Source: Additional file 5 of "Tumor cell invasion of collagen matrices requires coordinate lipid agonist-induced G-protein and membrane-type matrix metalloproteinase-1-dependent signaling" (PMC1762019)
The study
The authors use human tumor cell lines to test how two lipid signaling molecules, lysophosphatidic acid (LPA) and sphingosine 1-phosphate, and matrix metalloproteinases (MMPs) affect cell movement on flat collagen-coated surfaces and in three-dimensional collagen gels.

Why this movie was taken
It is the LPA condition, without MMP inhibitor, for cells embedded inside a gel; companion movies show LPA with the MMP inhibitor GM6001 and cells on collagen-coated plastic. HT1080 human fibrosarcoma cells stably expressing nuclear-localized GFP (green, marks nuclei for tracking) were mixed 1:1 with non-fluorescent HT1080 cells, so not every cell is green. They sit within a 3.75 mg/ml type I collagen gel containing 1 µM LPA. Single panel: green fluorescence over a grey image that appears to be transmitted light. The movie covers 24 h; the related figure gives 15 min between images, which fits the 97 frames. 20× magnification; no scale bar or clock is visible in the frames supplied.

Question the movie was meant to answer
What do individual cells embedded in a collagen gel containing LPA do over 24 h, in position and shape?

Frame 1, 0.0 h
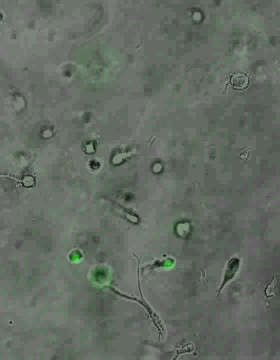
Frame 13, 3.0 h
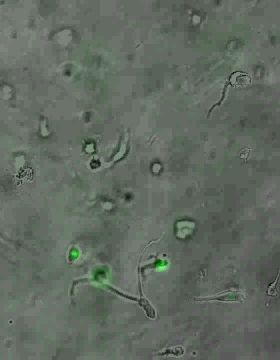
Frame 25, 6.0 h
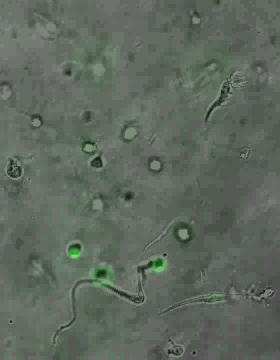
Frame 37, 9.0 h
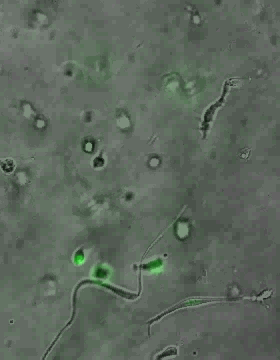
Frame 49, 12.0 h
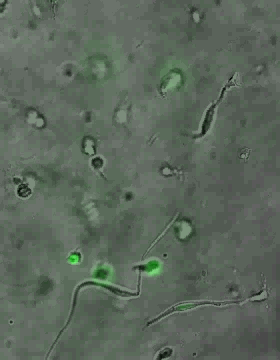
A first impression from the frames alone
A cell re-extends along the same curved line it vacated about 7 h earlier, suggesting a lasting track in the collagen. Seen: from 0 to 2.5 h the body lies at the speck-side end of a curved line and a tail runs back from it. By 3.0 h the cell has gathered at the tail end and become round. It stays there, increasingly defocused, until about 9 h. From 9.5 to 11.5 h a process grows back along nearly the same curve, and its tip ends about where the body first lay, judged against the fixed speck. Established: invading HT1080 cells can leave proteolytic tracks in collagen. Inference: the gel kept the path (a cleaved tunnel, aligned fibres or deposited adhesion material) and the cell reused it. This is stronger evidence for path memory than the spindle's shuttling, because the path looked empty for hours. The notes describe only spreading, defocus or possible lysis here.

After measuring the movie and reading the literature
Cancer cell re-extends along its own vacated path
One tumour cell in a collagen gel pulled back along a curved line, stayed balled up for about 6.5 hours, then pushed a thin arm out along almost the same line; whether the gel kept a trace of its earlier path was not tested.

The event is real, but it is one event in one of three cells I followed closely here, and its cause is untested. Neither collagen, nor cleavage, nor depth was imaged, and the path is already occupied when the movie starts.

At the start an HT1080 cell without clear nuclear GFP lies beside a stationary speck, at the lower right end of a bent line, with a tail running back up it. Over 3 h it withdraws to the tail end and rounds up. It sits there, losing contrast, until about 9 h. At 9.25-9.5 h a beaded process shoots out, and by 10 h it reaches close to where the body front first lay.

In background-subtracted images straightened along the line, the dark rim and bright core agree to about 1 px at both times, bend included. In between, intensity on the path is near background: -2.9 +/- 1.7, against about -30 at the start and about -15 on return. Rotating the path about the cell cuts the signal to about half or less. Not everything helps: image correlation and the median rim offset fail to separate the event from the empty interval, the per-frame match to frames 1-2 is noisy, and the close overlap lasts only four frames before the line splits. The empty interval is about 6.5 h, not 7.

Same identity is likely but not certain: the blob is continuous within about 16 px, but is faint with one 11 px jump near 8 h. Chance or an internal axis could restore a direction, though less easily a bend and an end point. I put 63% on a persistent external feature, split between a path made by the cell (30%), earlier fibres (20%) and an unseen strand (13%).

There is no repeat: two other cells here and five in the GM6001 movie S6 show no multi-hour exact match. One of those five re-forms a process loosely in the same place after a short partial retraction with the inhibitor present, which weakens, without excluding, a need for proteolysis. S1 was too crowded to judge.

The paper tracks GFP nuclei for distance and speed; Figs 7 and 8 and the text searched do not discuss retracing. The nearest paper opened says HT-1080 in collagen rarely retrace their void tracks; others show self-made fibre cues and backward motion in ready-made tracks. What remains is a single example of return, already allowed for by 'rarely'. Collagen reflection imaging from before the first extension would decide its cause.

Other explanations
Shares sum to 100% with the 30% for a cell-made path. 1. Pre-existing aligned fibres guided both passes, 20%: fibre alignment directs HT-1080 protrusions (PMC4589685); fibres not visible here, untested. 2. Retraction strand never left the path, 13%: nothing resolved at -2.9 +/- 1.7, but a submicron strand could be invisible. 3. Stable internal polarity axis or chance, 20%: explains direction, less well the bend and end point; the rotation test covers this one cell and the event was picked from many processes, so no movie-wide probability is claimed; a neighbour repeating direction without overlaying fits this rival. 4. Another cell or another depth, 15%: blob track argues against; low contrast in frames 33-37, the 11 px jump and a faint diagonal streak up-left argue for. 5. Artefact, 2%: specks stable; no consecutive frame pair is identical (smallest mean difference 2.91), non-consecutive repeats not tested. MMP dependence: untested for this event. In S6 with GM6001 cells still extend and withdraw processes, mostly in changing directions; 1 of 5 re-forms a downward process at frames 16-20 after partial retraction at 9-14, so loose re-extension occurs with the inhibitor present, which weakens a need for proteolysis.

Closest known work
Nearest, opened (passages): PMC4589685, HT-1080 in 3D collagen; fibre alignment directs protrusions; it states cells 'rarely' retrace the void tracks they leave and 'do not typically turn to retrace the void space' over 16 h. Same cell line and type of gel. What is left as new: one described event in which a process returns along the vacated line after about 6.5 h; 'rarely' already allows for it. PMC8956187 (passages): single cells align fibres and reinforce their own direction; forward persistence, not return. PMC9110550 (passages): HT1080 with GM6001 in laser-cut collagen tracks, single cells occasionally move backward and widening of narrow tracks persists; engineered, not self-made. PMC13365295 (passages): model of repeated retractions that plastically remodel fibres and polarize the cell; simulation, no path re-use reported in the passages read. PMC12998415: abstract only, not opened. HT1080 proteolytic tracks, zyxin-related back-and-forth motion and endothelial guidance tunnels are leads from memory that searches 22-26 did not return.

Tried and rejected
Column-wise ridge tracing, captured by the speck, replaced by background subtraction and straightening. Rotated image correlation: empty windows score similarly. Median rim offset alone: the empty window gives 0.5 px too. GFP as identity label: green excess stays about 3-5 in frames 1-49 and rises to about 7-11 only from frame 53, with its surroundings, so uninformative. Neighbour at about (168,170): extended right in frames 39-45, retracted by 46-48, extended again in 49-57; similar direction, but the body moved about 8 px and the lines do not overlay, so not a repeat. Cell at about (124,165): does not return to the same line.

